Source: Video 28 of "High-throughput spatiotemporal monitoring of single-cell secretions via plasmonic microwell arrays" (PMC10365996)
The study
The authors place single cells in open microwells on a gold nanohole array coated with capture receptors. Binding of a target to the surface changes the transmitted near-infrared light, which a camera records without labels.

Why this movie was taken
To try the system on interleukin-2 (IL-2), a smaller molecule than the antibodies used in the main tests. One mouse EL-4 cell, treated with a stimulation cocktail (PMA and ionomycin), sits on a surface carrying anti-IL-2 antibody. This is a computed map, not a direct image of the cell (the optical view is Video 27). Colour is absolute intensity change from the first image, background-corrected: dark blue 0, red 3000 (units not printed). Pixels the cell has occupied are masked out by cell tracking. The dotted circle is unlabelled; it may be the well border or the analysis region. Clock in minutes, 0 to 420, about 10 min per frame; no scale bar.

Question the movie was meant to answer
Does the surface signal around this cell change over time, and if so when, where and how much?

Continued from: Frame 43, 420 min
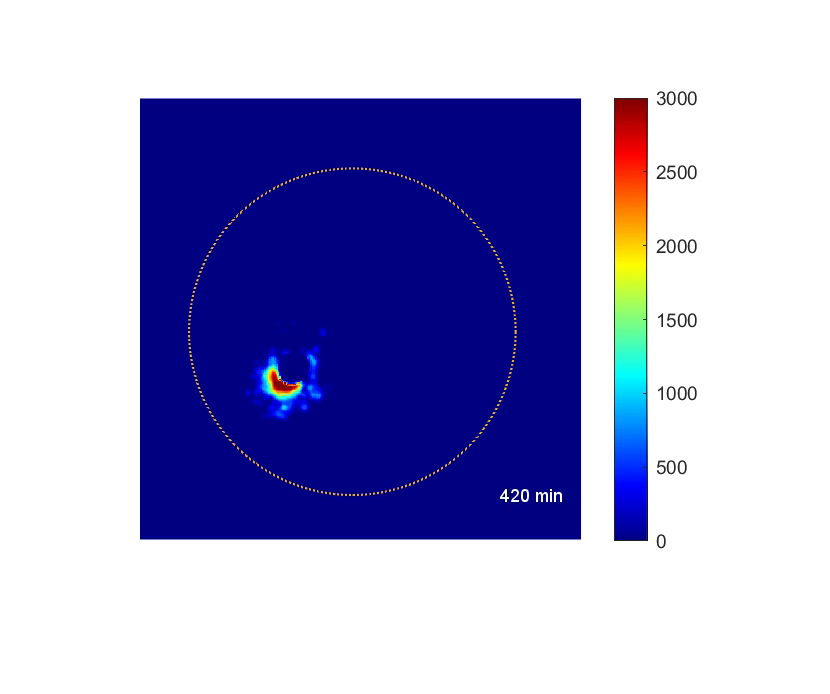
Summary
A single EL-4 T-lymphoma cell, driven by PMA and ionomycin, sits on gold carrying anti-IL-2 antibody. In T cells generally, these drugs switch on Il2 through NFAT, AP-1 and NF-κB. The cytokine must be made and exported before nearby antibody can capture it and change the transmitted light.

The map starts at zero because it is its own reference. Faint rim spots by 10 min came too early for new IL-2 and were probably membrane shifts. A persistent crescent formed on one flank at about 110–130 min, peaked near 1,200 at 150 min and halved in total at 160 min before recovering. It jumped to nearly 2,900 at 250 min, fell to about 2,000 at 260 min, and made no net gain until a step at 310 min. It stayed high after 330 min. At 400 min the total nearly doubled as the cell shifted toward that flank, and by 420 min most of the inner band was near the 3,000 limit. Slow IL-2 accumulation probably lies beneath larger swings from contact, cell movement or diffracted light, but the map cannot separate them.

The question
The movie answers clearly that the surface signal changes, but only partly whether IL-2 causes it. Compared with 0 min, the lasting change is established by 110–130 min and strengthens in uneven steps, from 400–650 across most of the crescent at 130 min to about 3,000 or more at the end. Until 390 min over 80% of it, and usually over 90%, lies on one flank, mostly within a cell's width, with weaker spots around the far rim and beyond; most of the well remains near zero. The delay and rising floor suit secretion, whereas the reversal after 250 min does not. The matching optical view shows the cell nearly still and no larger until 390 min, so the earlier rise is not the cell's outline travelling or spreading; the 400 min step coincides with a real shift of about a tenth of a diameter. A non-secreting cell in the same study gave only flickers up to about 600 over 220 min, but it is another cell type on a different test. These values are intensity changes, not IL-2 amounts, and there is no unstimulated EL-4 or non-binding antibody control here.

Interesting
The cell keeps its strongest change on one flank for about five hours. This could reflect polarised IL-2 release, or one-sided close contact with the gold. An antibody-secreting hybridoma in the same study also starts one-sided but closes into a full ring within about three hours, and IgM-secreting cells on a similar sensor first released toward the Golgi side (PMC12021086). The lasting asymmetry here is clear, but polarised release is a guess. Labelling the Golgi and centrosome, and imaging membrane contact by interference reflection, would help separate them.

The persistent change begins after about two hours, a plausible delay for new gene expression. I am moderately confident of the onset, less so of its cause, since activation can also change how a cell grips the surface. Cyclosporin A should block NFAT-driven IL-2, and brefeldin A its export; on a similar sensor brefeldin A cut IgM secretion about 25-fold (PMC12021086). A crescent that survived either drug on a comparably shaped cell would argue for contact.

Spots beyond the cell edge fade and return at the same sites, often together with the crescent. Diffraction by a reshaping cell or fixed surface patches seem likelier than secreted vesicles, with moderate confidence, though the secreting hybridoma's map is speckled too. Signed rather than absolute maps, an inert bead in the cell's place and a membrane dye would test this.

